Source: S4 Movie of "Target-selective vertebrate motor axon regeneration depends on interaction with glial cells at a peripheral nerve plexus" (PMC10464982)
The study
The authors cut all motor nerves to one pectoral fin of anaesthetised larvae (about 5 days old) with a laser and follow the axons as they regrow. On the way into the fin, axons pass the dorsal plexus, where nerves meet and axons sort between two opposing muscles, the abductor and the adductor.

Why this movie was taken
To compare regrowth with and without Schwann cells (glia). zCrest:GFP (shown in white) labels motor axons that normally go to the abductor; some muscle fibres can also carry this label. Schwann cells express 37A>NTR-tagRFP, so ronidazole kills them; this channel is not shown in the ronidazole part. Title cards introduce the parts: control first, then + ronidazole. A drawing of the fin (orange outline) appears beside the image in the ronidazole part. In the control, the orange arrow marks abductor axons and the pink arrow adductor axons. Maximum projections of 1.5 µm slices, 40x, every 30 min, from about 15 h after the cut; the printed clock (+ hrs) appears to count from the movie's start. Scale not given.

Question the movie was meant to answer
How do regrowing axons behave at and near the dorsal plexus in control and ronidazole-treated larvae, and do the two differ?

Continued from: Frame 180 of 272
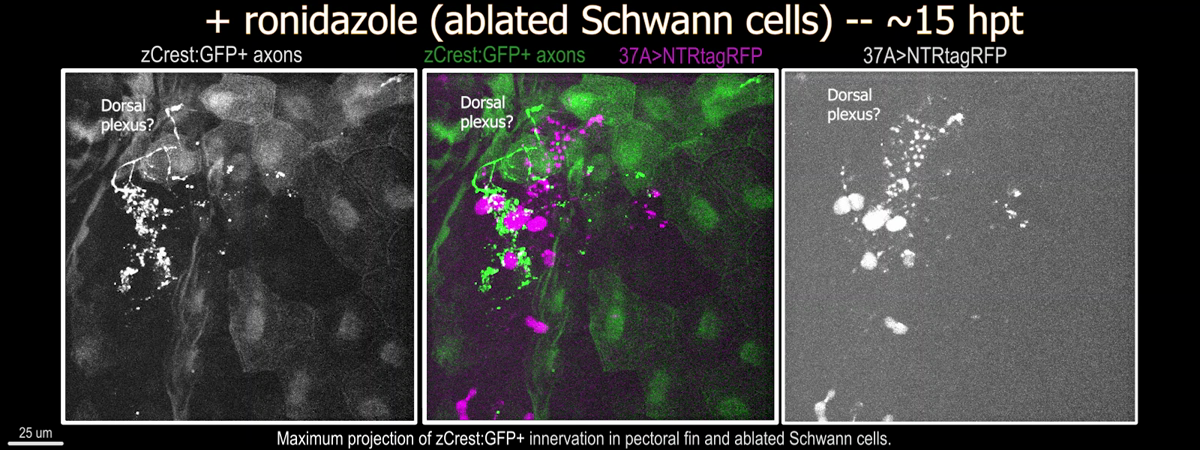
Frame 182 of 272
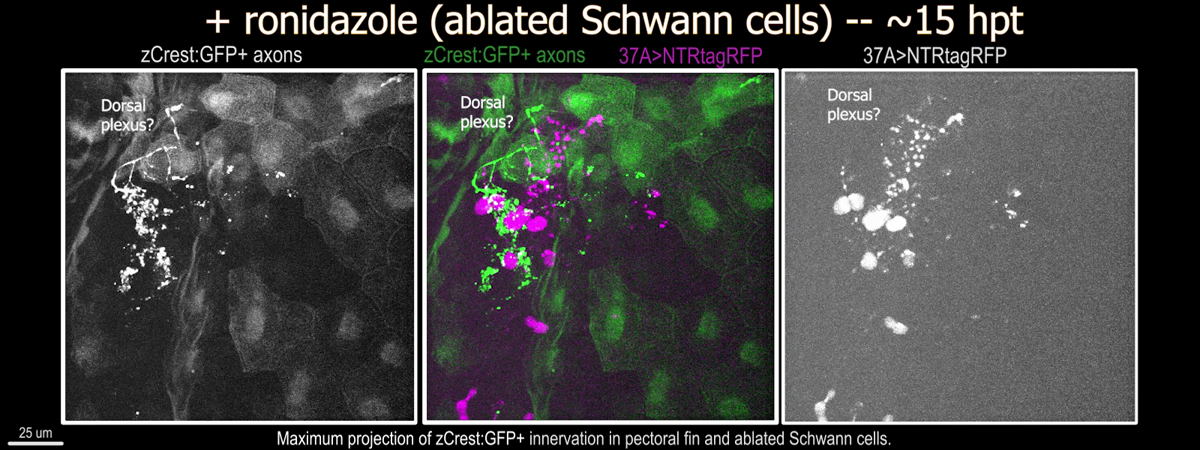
The axons and dying Schwann cells are still held at the ~15 h time point: every GFP granule, continuous axon and glial fragment keeps its place, so the lack of advance is not evidence that axons stall without glia.

The held view does suggest that the Schwann cells are at different stages of breakdown. Some NTR-tagRFP bodies are smooth and roughly 7–10 µm across by the 25 µm bar, probably whole cells that have rounded up, while others have become trails of much smaller pieces. Phagocytes that have swallowed the label could look like the larger bodies.

The continuous zCrest:GFP axons curve into the near end of the granule cluster, where they can no longer be followed as smooth shafts. Living axons therefore probably meet old axon debris there, and the time-lapse should show whether they emerge from it and in which direction.

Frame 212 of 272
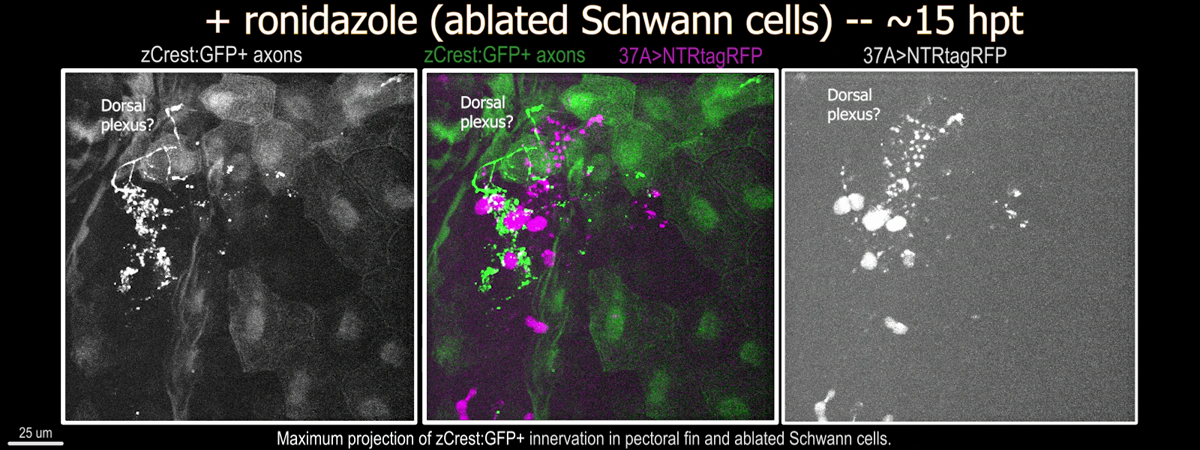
The axons and dying Schwann cells are still held at the ~15 h time point, down to the smallest glial fragment, so this interval cannot show whether axons grow, stall or stray without glia.

The held view does show that the two kinds of remains do not always go together. The trail of small NTR-tagRFP fragments closest to the presumed plexus contains few zCrest:GFP granules, unlike the cluster of rounded glial bodies farther along. These Schwann cells may have served nerves whose axons lack this label, such as those to the adductor, or their axon debris may already have been cleared.

The fragments also form a scattered band of separate round dots, and some overlie a faint polygonal cell, probably skin. In other zebrafish injuries skin cells engulf axon debris, so this cell could have taken up glial pieces, but a projection may simply stack the two.

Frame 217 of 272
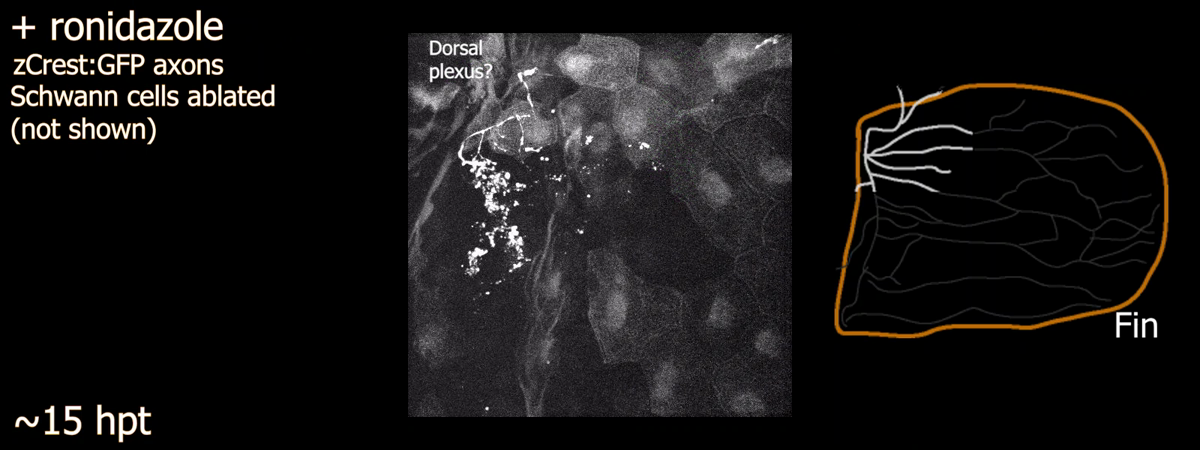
The axons are still at the ~15 h time point, and every continuous shaft and GFP granule keeps its place, so regrowth without glia cannot yet be judged. The Schwann cell channel is now left out, so any later contact between axons and glial remains will have to be inferred.

The fin drawing shows what is at stake: nerves normally fan out from the dorsal plexus into several paths across the fin. Here, the continuous zCrest:GFP axons form only a small set of thin, angled processes near the presumed plexus. One runs to a short, bent end away from the granule cluster, while another curves into the cluster. Without a clear plexus, either end could be where axons enter, so I cannot say which processes are growing tips. Extension in the time-lapse should reveal this, and whether axons follow or leave their former routes.

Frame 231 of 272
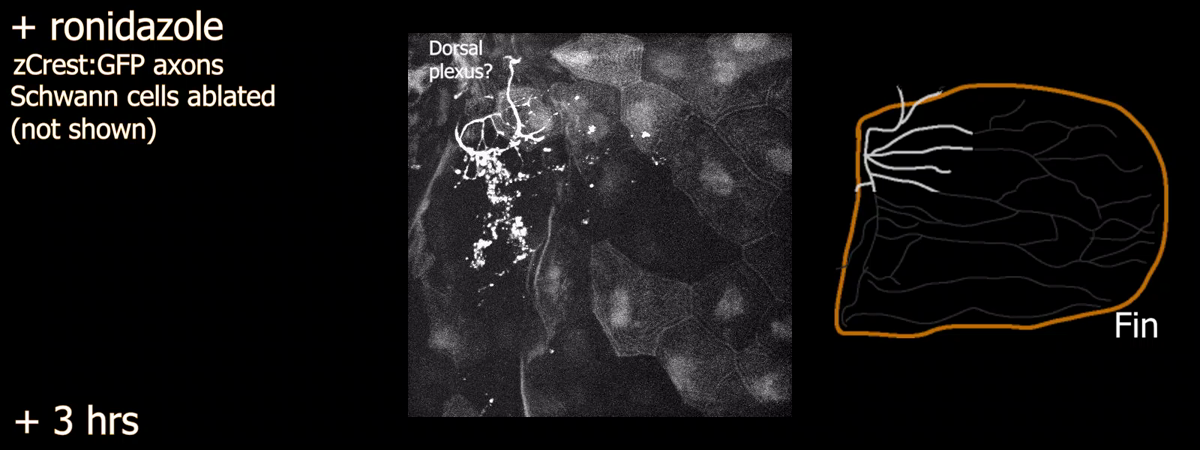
Without glia, axons are growing, but their new growth stays near the presumed plexus, branching and looping instead of extending far into the fin. Over 3 h, the broken, angled zCrest:GFP process becomes a thick, nearly straight shaft with a fan of short branches at its far end. Its bent outer end holds its place as the shaft fills, so it is probably where axons enter the view, with later axons perhaps joining a pioneer. The curved axon also thickens. From about +2 h it sends a process across the head of the granule cluster, and by +3 h this arc meets or overlaps the other shaft's branches.

Regrowth itself therefore does not need intact Schwann cells here; direction may. Most granules persist as separate spots, some thinning out, and the beads have not joined up, which favours debris. Only short processes dip into the cluster's near end, so axons have not yet followed that former path, unlike control abductor axons. Slow clearance or early exploration could also explain this.

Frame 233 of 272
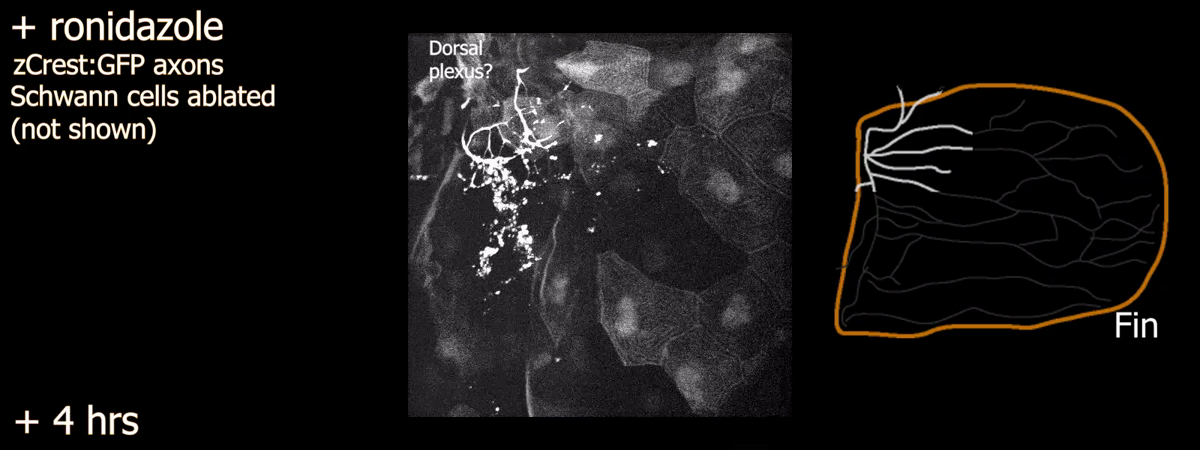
Without glia, axons keep probing around the presumed plexus, and one fine process now heads away from the former nerve path. A thin, dotted zCrest:GFP process crosses the straight shaft, probably from the curved axon. By +4 h it carries a bright, elongated swelling farther out, beyond where it was last visible. This is probably an advancing growth cone filling with cytoplasm, though the gaps could mean that an existing faint process has brightened or shifted into view.

Elsewhere the axons remodel more than they lengthen: the shaft sprouts a small fork near its presumed entry end, its terminal fan holds with slightly rearranged tips, and the curved axon keeps its looping branches. The whole tissue has shifted slightly, so changes in position alone are not growth.

Only short, beaded processes enter the granule cluster, whose granules largely persist. Axons can therefore start branches without intact Schwann cells, but still do not visibly follow the old path. Whether the outlying process is stabilised will test misrouting against brief exploration.

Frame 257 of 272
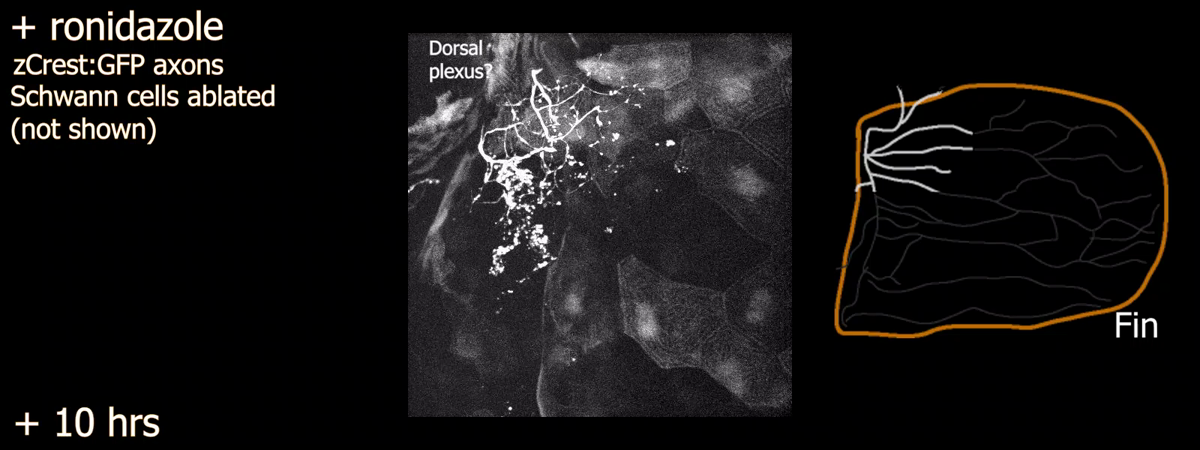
Without glia, axons can still extend and stabilise branches, but they spread from the presumed plexus in several directions instead of building one trunk. From about +5 h, one branch of the terminal fan lengthens outward behind a swollen tip, probably a growth cone. Its tip then stops near +6 h and the shaft thickens by +8 h, probably as microtubules consolidate it, while only fine processes probe beyond. By +8 h a second thick shaft also runs from the presumed entry end beside the first.

The outlying swelling I noted at +4 h does not persist, but a thin, beaded process takes a similar course across the straight shaft. It reaches far out with a forked end by +9 h, which looks broken into spots by +10 h, so this path is not yet secured. Other fine processes appear on both sides of the granule cluster, and from about +9 h one on its body side starts down beside the old path, while the distant clumps remain separate spots.

Growth machinery therefore works without intact Schwann cells, whereas organised direction appears impaired. Uncleared debris or phagocytes could contribute, and the muscle each branch occupies is unclear.

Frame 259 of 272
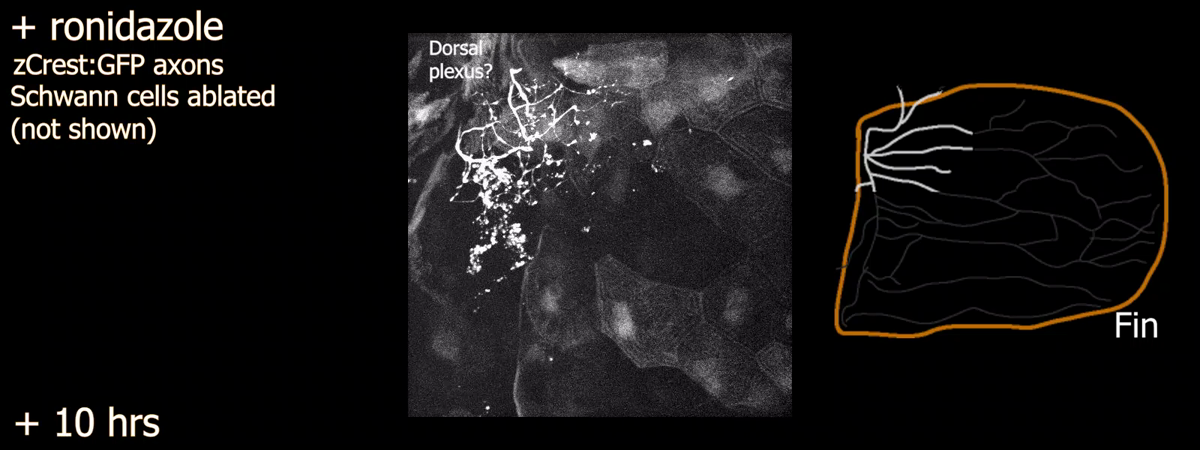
Without glia, axons keep probing with fine processes while their main routes hold. The clock still reads +10 h, but the tissue has shifted and fine tips differ, so this is probably the next 30-min sample. The outlying beaded process, which I said looked broken, keeps its swelling and forked end, and its last pieces now join into thin strands reaching slightly farther. The thickened fan branch keeps its tip in place while a faint, curved thread appears more clearly beyond it. Near the body-side edge of the granule cluster, a small spur is lost from an angled process, so axons are probably pruning some tips as well as extending others.

The spread of paths therefore lasts longer than one brief probe, which favours poor guidance over failed growth, though small focus changes can make such thin axons seem to join or break. The granule clumps barely change, consistent with slowly cleared debris.

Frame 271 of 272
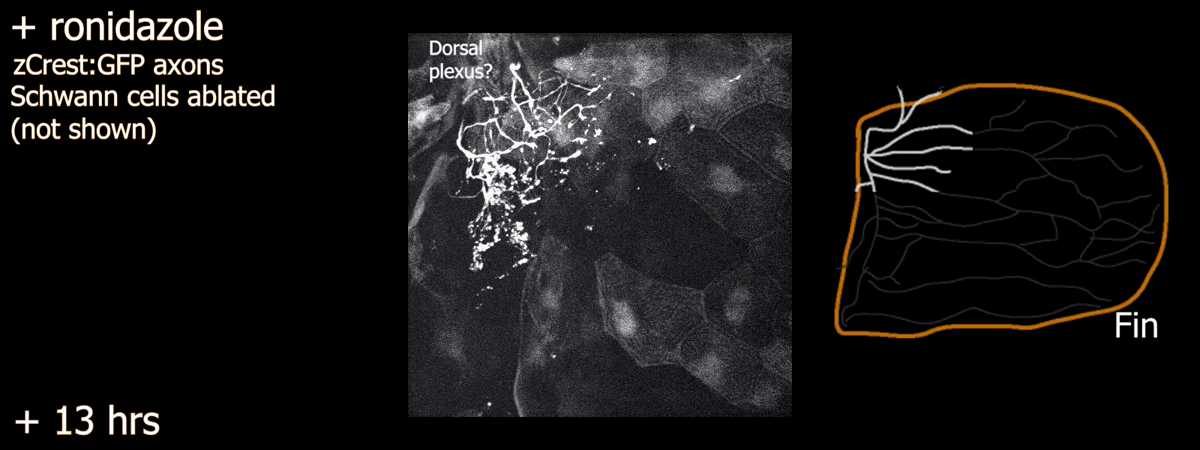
Without glia, axons still prune and consolidate, and only late do a few thin processes start along the old path. From about +10 h, fine zCrest:GFP strands extend from the body side of the granule cluster into space that was nearly empty before, running about 15 µm toward the distal clumps by +13 h. They stay thin and split, unlike the control trunk.

On the outlying beaded process, the far, forked end breaks into spots around +11 h and is gone by +12 h, while the part nearer the plexus fills into a firm shaft. I gave that last stretch too much weight as a lasting path; it was probably retracted or shed. A thin loop from this shaft back toward the presumed entry end becomes clear. Short branches beside the cluster thicken, while the angled process below fades to a thread. The fan branch tip barely advances.

Retraction therefore does not need intact Schwann cells, but here it leaves a looping network near the plexus, not the trunk the control built by +13 h. This supports weakened guidance, with Schwann cells perhaps directing which branches are kept, although the late strands mean that part of the difference could be delay. Distal granule clumps keep the same area, so debris is not visibly cleared, and muscle identity remains unresolved.

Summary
Cut motor axons must regrow through the dorsal plexus and re-sort between abductor and adductor muscle. In the control at ~15 h after the cut, Schwann cells still formed a bridge and long processes, while zCrest:GFP axons had barely left the plexus. By +8 h, abductor axons had built a branched trunk and a long side branch. Adductor-side branches extended, then largely withdrew between about +3 and +8 h. One thin axon that began on the adductor side escaped this: it turned, advanced at roughly 12 µm/h to about +7 h, paused, and grew about 10 µm more by +13 h. The other control axons then mostly held their routes.

After ronidazole, the Schwann cells had rounded up or fragmented by ~15 h, and GFP granules, probably axon debris, lay among them. Axons still grew: shafts thickened and branches formed by +3 h, and processes spread in several directions by +10 h. One far-reaching process lost its end by +12 h. From about +10 h, thin strands began to run along the granule-marked path. At +13 h a looping network remained near the presumed plexus. Axon growth and pruning therefore continued without intact glia, whereas organised routing probably depended on them.

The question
The movie answers this partly. The two larvae clearly differ. Control axons pass the plexus, build an abductor trunk early and mostly, but not completely, withdraw from the adductor side (frames 31, 81–136, especially 115). Treated axons grow but branch and loop around the presumed plexus, without a dominant trunk (frames 217–271; frame 167 shows the glial loss). This fits Schwann cells directing axons more than permitting growth, as in the larval lateral line, where axons lacking Schwann cells regrow but often stray (PMC3780720).

Limits remain: one larva per condition, an uncertain plexus position after ablation, no muscle identity for the treated branches, and a brighter display of the treated larva, which makes debris hard to compare. Toxic or phagocyte effects could contribute, and the late strands on the old path mean that some of the difference could be delay. Wrong-muscle targeting without glia is not shown.

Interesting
1. *Persistent granules.* Without glia, the distal GFP clumps keep the same area from ~15 h to +13 h, and about a quarter of the granule area overlaps Schwann cell remains at the start. I am moderately sure they are debris. Some hollow spots also persist for hours in the control, and in the lateral line leukocytes, not Schwann cells, set the pace of clearance (PMC3780720), so phagocytes busy with dying glia may matter more than the missing glia. Test: image a phagocyte marker with both labels, and deplete macrophages without killing glia.

2. *Pruning without glia.* The outlying process loses its far end around +11 to +12 h while its nearer part thickens. Retraction may be intrinsic or muscle-driven, with Schwann cells biasing which branches survive. The loss is fairly clear; the mechanism is a guess. Test: track single axons with a microtubule reporter and muscle labels, in both conditions.

3. *An axon that escapes correction in the control.* The distal axon starts from the same adductor-side branch whose other ends are withdrawn by +3 h, yet it keeps growing through a very thin link and turns between +11 and +13 h. Its first stretch follows a glial process seen at 15 h; its outer part does not match any glial process visible then. I am fairly sure of its origin, less of its muscle, and cannot name its cue. It may have passed the region where correction acts, or found a target. Test: two-channel time-lapse with a muscle label, then laser-kill one Schwann cell beside the link or ahead of the tip.

